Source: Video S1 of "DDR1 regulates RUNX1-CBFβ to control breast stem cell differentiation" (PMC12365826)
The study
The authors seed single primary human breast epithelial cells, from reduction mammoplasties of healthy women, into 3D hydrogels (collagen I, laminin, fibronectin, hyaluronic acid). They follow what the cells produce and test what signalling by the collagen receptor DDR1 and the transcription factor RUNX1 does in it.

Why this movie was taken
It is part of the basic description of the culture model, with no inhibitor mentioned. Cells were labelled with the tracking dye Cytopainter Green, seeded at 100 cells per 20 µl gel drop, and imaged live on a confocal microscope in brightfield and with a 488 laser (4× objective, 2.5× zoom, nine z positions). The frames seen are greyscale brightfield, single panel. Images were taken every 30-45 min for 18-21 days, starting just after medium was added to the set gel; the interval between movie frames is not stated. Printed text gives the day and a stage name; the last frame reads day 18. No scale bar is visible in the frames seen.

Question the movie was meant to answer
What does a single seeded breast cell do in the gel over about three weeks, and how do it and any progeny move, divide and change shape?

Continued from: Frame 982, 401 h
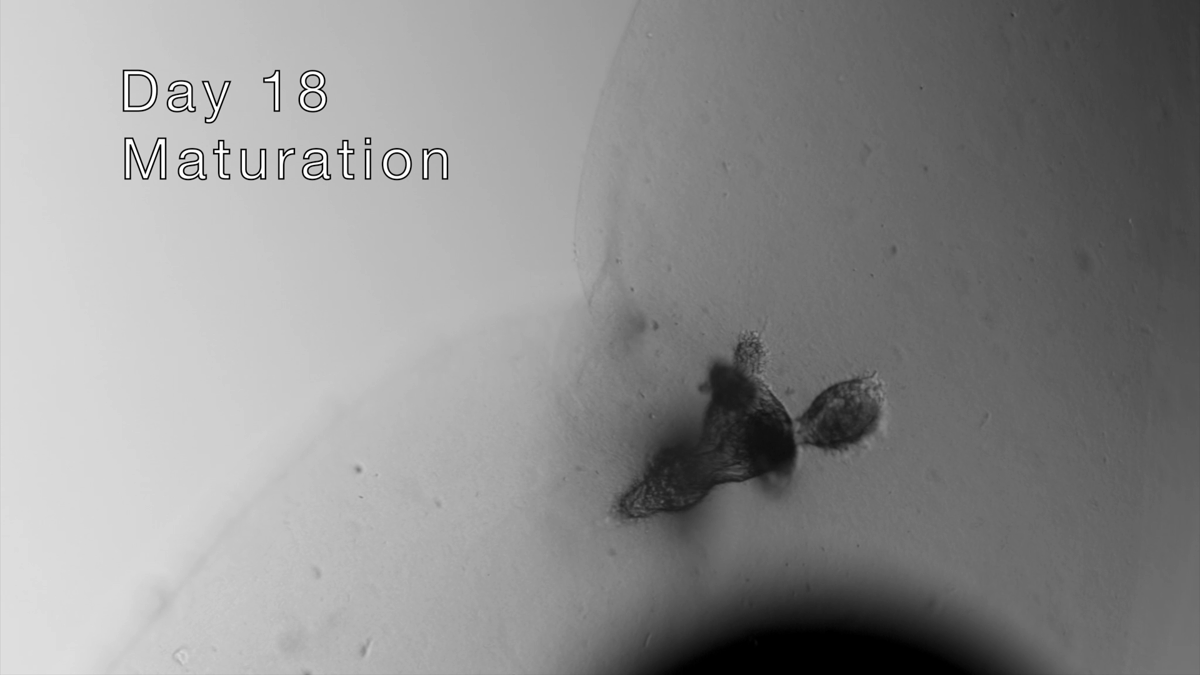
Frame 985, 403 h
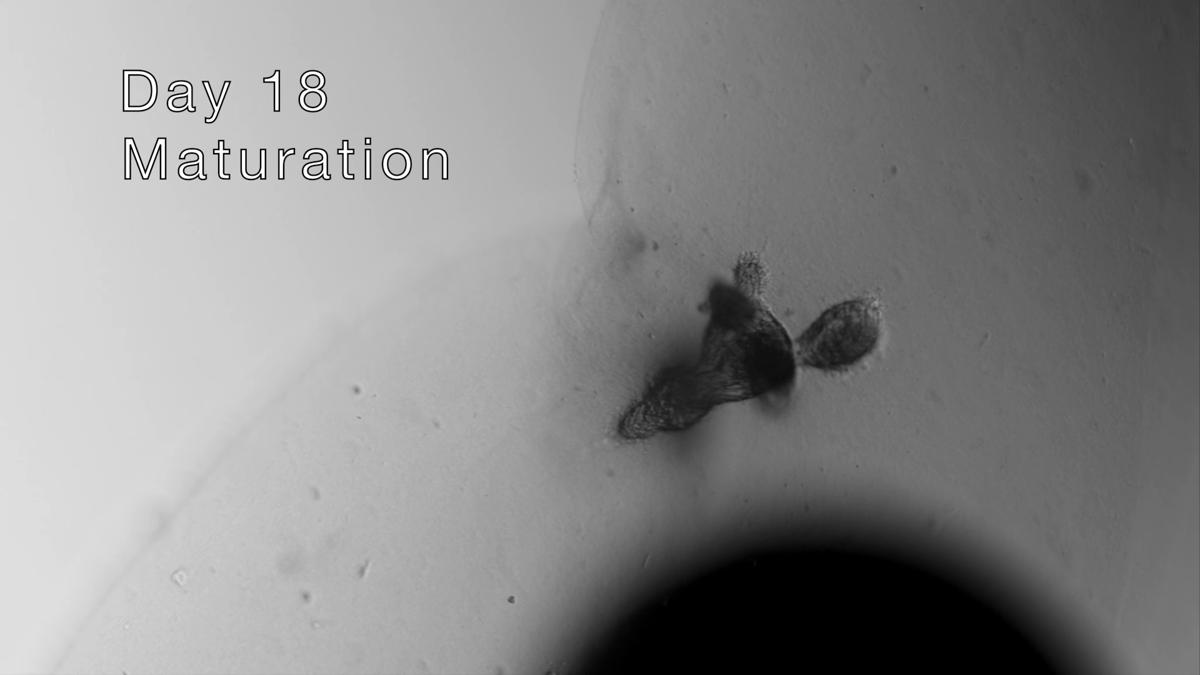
The colony holds its mature branched form over this interval, while only its surface appears to stay active. Nearby specks and all the arms jump together by the same amount, so the displacement is of the field and not migration. With that removed, the edgeward arm, slender prong, narrow neck and far club keep their lengths. This supports the earlier view that contraction is close to balanced by matrix resistance and tissue packing.

The edgeward tip looks slightly blunter and cleaner in outline, and the far club's small hooked tip process becomes less distinct among its fine fringe. Probable actin-rich protrusions could be retracting or turning over without moving the arms, but a small focus change would look much the same.

The smooth, dark, out-of-focus body nearby moves roughly with the field and is probably a bubble or another opaque object, not growing tissue. No division, lumen or layering is resolved.

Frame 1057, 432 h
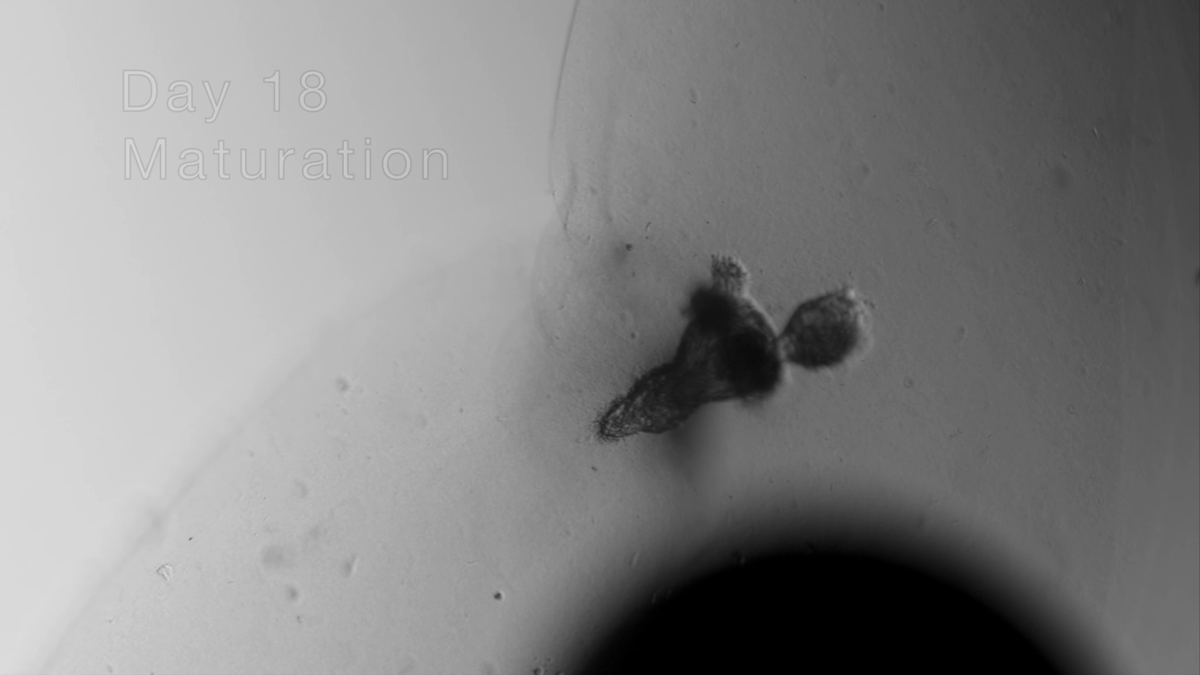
The colony ends the record still branched and almost unchanged in size, while its far club slowly rounds. Its tip-to-tip span and outline stay nearly constant, so contraction and matrix resistance remain close to balance for the tissue as a whole. The club changes gradually from a spindle into a stouter egg shape: its length-to-width ratio falls from about 1.3 to 1.2 by 432 h, without the outline shrinking, while its narrow neck persists. Cell packing and surface tension carried by actomyosin would round a tissue lobe in this way, and a little growth could add girth, though tilting or focus could exaggerate it. Specks on several sides still converge slightly toward the colony, most of all on the side of the slender prong, fitting continued collagen compaction, but their uneven drift suggests the gel also shifts as a whole.

The slender prong hardly changes in length and ends in a tuft of small round bodies. The edgeward arm keeps its length while its blunt tip narrows to a granular point. Cells there may be drawing inward, leaving rounded cells or fragments; protrusions and local death remain alternatives, but breakdown does not spread.

The opaque body stays put while the gel drifts, so it is probably a bubble outside the matrix. Lumen, layering and lineage remain unproven.

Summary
Breast epithelial cells build tissue by gripping collagen, pulling on it, dividing and holding their neighbours. The printed days run ahead of the labelled hours in mid-movie, so I use the days where shown.

One compact cell put out only hair-thin processes for about 11 h, then probed the gel and became a spindle by 34 h. It rounded up at about 56 h and was replaced at once by two cells; one of these repeated this at about 74 h. The progeny separated and rejoined, sending out leading cells that returned, and on day 6 (134 h) abruptly gathered. By 137 h, after a break in the record, they were stretched out again. By day 11 (207 h) a node carried a forked centre, a far arm and an edgeward arm whose leading cells repeatedly detached and reconnected. The arms then thickened and their ends swelled. By day 16 (345 h) the colony was shortening and widening, and on day 18 (432 h) it was a compact, branched organoid with a necked club.

Proliferation, adhesion and actomyosin traction would explain this sequence, but no molecule was measured. The gel edge bent inward beside the colony, and specks moved in with it, supporting traction.

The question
The movie answers most of this. It clearly shows the shape sequence: a single cell (0 h), a spiky cluster (134 h), a branched chain (207 h), thick arms (345 h) and a compacted branched organoid (432 h). Movement is also clear: cells probed, parted and rejoined early, then moved mostly as a connected group.

Division is well supported early: a cell rounds up for one image and two take its place at about 56 and 74 h, and probably at 96, 120 and 169 h. Chromosomes are not seen, and rounding alone can mislead: the founder's contraction at 41 to 43 h gave no daughter, and one round cell at 196 h stayed swollen too long for mitosis. Later divisions are inferred from added tissue. Single-cell origin is likely but not proven, because cells could join from other depths. Lumen, layering and lineage cannot be judged; in an earlier breast hydrogel culture, the rare complex organoids grown from single cells held only basal-keratin cells (PMC4772689). This is one colony, so how typical it is remains unknown.

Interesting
1. Cells dispersed and reconnected before stable branches formed, and the day 6 colony gathered and was then found stretched out. Early branching may depend on weak, reversible adhesion and on tracks in collagen. Human mammary organoids in floating collagen also elongate by back-and-forth cell motion that plastically reshapes the matrix (PMC8115695). I am confident of the motion, less of the cause. Test with E-cadherin and membrane reporters, collagen reflection imaging, and myosin or protease inhibitors.

2. The gel edge bent inward near the colony, and from 207 to 248 h specks on that side moved inward several times farther than those opposite. The organoid may create the tension that shapes it. I am fairly confident of the deformation, moderately of its source. Test with embedded beads, cell-free gels, and laser cutting or blebbistatin.

3. Late tips carried granular fringes and small round bodies, while one club rounded on a narrow neck without shrinking. Tips may shed, bleb or lose cells as outgrowth ends, and the club might be lobule-like. The shapes are clear; their meaning is uncertain. Test with live caspase and membrane reporters, then 3D staining for keratins, polarity and lumen.

